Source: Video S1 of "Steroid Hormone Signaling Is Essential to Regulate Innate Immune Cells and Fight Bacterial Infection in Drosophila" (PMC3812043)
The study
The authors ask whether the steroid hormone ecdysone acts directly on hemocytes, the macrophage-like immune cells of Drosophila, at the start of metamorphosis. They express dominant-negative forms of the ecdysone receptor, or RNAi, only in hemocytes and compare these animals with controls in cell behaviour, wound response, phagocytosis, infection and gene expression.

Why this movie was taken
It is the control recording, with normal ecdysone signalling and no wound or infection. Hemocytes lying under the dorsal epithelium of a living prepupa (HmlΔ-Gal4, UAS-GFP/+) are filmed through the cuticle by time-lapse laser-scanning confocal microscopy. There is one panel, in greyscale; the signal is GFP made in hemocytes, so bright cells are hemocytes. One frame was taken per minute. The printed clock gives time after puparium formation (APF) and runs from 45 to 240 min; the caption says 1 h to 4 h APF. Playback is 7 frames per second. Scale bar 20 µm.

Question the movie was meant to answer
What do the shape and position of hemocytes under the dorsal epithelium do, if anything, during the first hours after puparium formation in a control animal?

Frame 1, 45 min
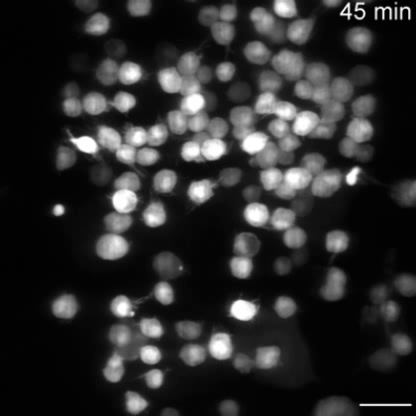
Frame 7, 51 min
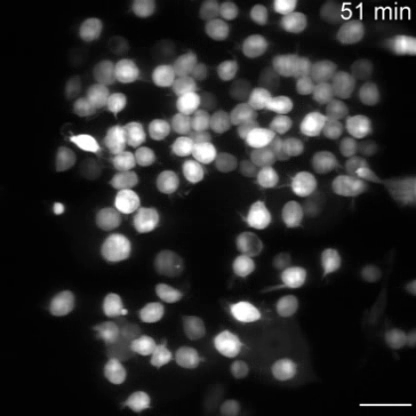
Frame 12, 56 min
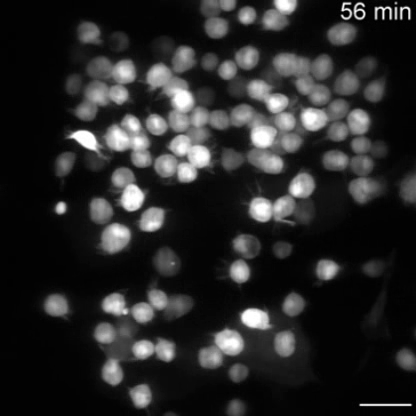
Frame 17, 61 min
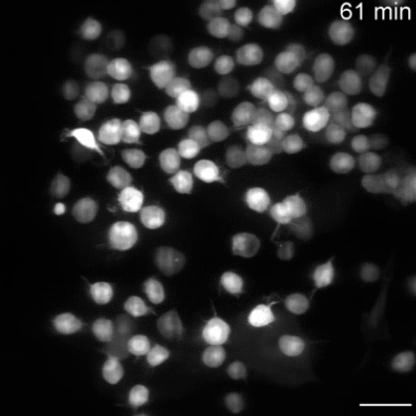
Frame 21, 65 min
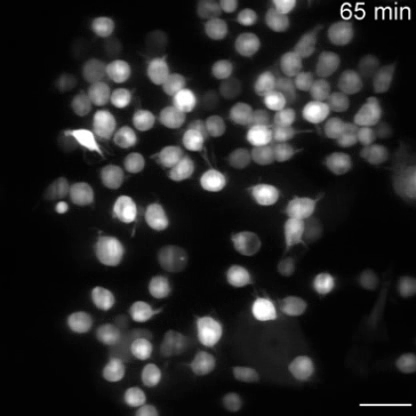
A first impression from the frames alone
One anchored hemocyte remodels from a spindle into a body with a looped fringe, then a blocky strutted shape, without leaving its site. Seen: the cell is a two-ended spindle at 45 min. From about 95 to 195 min it carries a curled, basket-like fringe on one side, and at 224 to 240 min it is angular with a thick strut. It barely travels while its neighbours disperse, and it stays saturated while the others dim. Inference: it could be a distinct adhesive or activated state, a hemocyte wrapping a local structure such as a nerve, sense organ or muscle attachment, or a different HmlΔ-positive cell type. The looped fringe differs from the straight spikes of other cells and may be a ruffling lamella.

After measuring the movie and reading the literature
One bright blood cell stays and changes shape
In one control fly at the start of metamorphosis, one very bright blood cell stayed within about 8 micrometres of its place for three hours while changing from a spindle to a blocky cell with a lacy membrane skirt, a skirt that other control cells also make, so this is probably an ordinary activated cell that did not move off.

First, the limits: no test of cell type, adhesion or cause can be run on this file, which has one GFP channel and one projected view, and the whole combination was seen in 1 cell of 47 tracks in one animal. Some measurements also speak against calling it ordinary.

What is seen. The cell can be followed in all 196 frames. It ends about 7 µm from its start, is never more than 8.3 µm away, and moves a median of 2.2 µm per 30 min against 6.9 µm for the 47 tracks, of which three are as slow. Its path speed, 0.41 µm/min, is the lowest of 47 (median 0.98). It changes from a two-ended spindle to a rounder, then blocky body. Faint threads at frames 27-40 become a clear lacy skirt by frames 56-66, joined to the body; bar and strut form after frame 171. The web changes over minutes: early on its texture still correlates 0.71 after 12 min, later it reaches the 0.48 background by then. My faster first estimate is withdrawn. The body is clipped throughout, so 'stays bright' only means above the ceiling, while cells with clipped pixels fall from 19 to 1.

Does it recur? The full combination: 0 of 5 other movies. The fringe: yes in both control prepupa movies, S3 (wounded) and S5 (bacteria-injected), though most S3 cells move. It is not cleanly absent when ecdysone is blocked: none in the 16 S2 frames viewed, but one S4 cell is spread and crescent-shaped and stays for about 80-90 min.

Explanation (inferred, 0.65). A normally activated plasmatocyte that remodels but does not leave, made conspicuous by strong GFP. For: Fig. 1C shows the same spindle or teardrop body with veined lamella in controls. Against: it is earlier than the plain cells shown at 1 h, and its speed matches the ecdysone-blocked mean in Fig. 1K rather than the control mean. Attachment to a nerve or muscle site (0.18) or another cell type (0.12) stays open; known PSC-like spiky cells are small and motile.

In print. The source reports the shape change (Fig. S4 gives mean speed only), but nothing I read there describes a cell that remodels and stays. Nearest otherwise: cultured prepupal hemocytes that ruffle near their point of adhesion and pupal hemocytes of varied speed in vivo. Ninjurin repression drives patch dispersal, so retained adhesion is possible but untested.

Verdict: observation confirmed; a special state is not shown. What is left as new is one cell in one animal.

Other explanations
(1) Adherent to or wrapping a local structure (sensory neuron, muscle attachment, trachea): 0.18. For: fixed site, two-ended spindle, later struts. Against: only weak; the long axis turns from about 70° to 35°, but later angles are unreliable because the body is nearly round. Nothing is labelled, so untestable here. (2) A distinct HmlΔ-positive type (lamellocyte, PSC-like small spiky cell, Adhesive plasmatocyte): 0.12. For: early spindle, brightness, lowest speed of 47. Against: PSC-like cells are reported as smaller and highly motile; no markers. (3) Separate cells or debris beneath it: 0.03. Against: the web is joined to the body and changes over minutes. (4) Other, including an unhealthy or dying cell: 0.02; no fragmentation or blebbing was seen. Not exclusive: saturation probably helps this cell look unique, because a very bright cell reveals thin sheets that dim cells may hide (inferred, untested). Drift and focus do not make the web; whole-field jumps are 2-5 px.

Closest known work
Nearest for shape: PMC3812043 (source, opened): control prepupal hemocytes go from round to lamella-bearing; staying put is not discussed. Nearest for ruffling in place: PMC3863427 (opened, passages): cultured white-prepupal hemocytes ruffle, about 62% non-polarised, and their random migration is 'highly confined to a fixed spatial region surrounding the point of adhesion', which the authors contrast with in vivo migration. PMC12393715 (opened, passages): hemocytes in early pupae vary in speed and steering; no anchored fringed cell in the passages. PMC10560556 (opened, passages): pupal subtypes; PSC-like cells are small and motile at 4 h APF; an Adhesive-PL cluster is defined by transcripts. PMC11664169 (opened, passages): ecdysone-induced Abrupt represses ninjurins to disperse patches, and stabilised ninjurins block it; no single-cell test in the passages. PMC5537569, PMC4359741: abstracts only (sensory-neuron niche; Eater). Left as new: one in vivo instance, in one animal, of a prepupal hemocyte that remodels fully without leaving its site.

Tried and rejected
Fringe area by intensity window: 547 px at frame 1, before any clear fringe, so contaminated by neighbours; dropped. Turnover within 3-4 min: not supported by registered correlation, which shows persistence beyond 12 min in frames 60-85 and about 5-12 min in frames 110-140; that test's null is high (0.48), from best-shift search and body glow. Dim vacuolated cell as equally anchored: rejected, 30-min displacement 11 px. Persistent saturation as retained GFP: unreadable, clipped. 'Bright S4 cell is a match': weak; 30-min displacement 7 px (about 5 µm), net 20 px (about 16 µm), lost in 10 frames, track jumps, no fringe. 'No fringe in ecdysone-blocked movies': rejected after brighter views showed a spread crescent cell in S4. S2 bright cells also stay (3.9-5.5 px per 30 min), as nearly all do there. First S4 track and two S3 tracks had wrong starting points or merged.

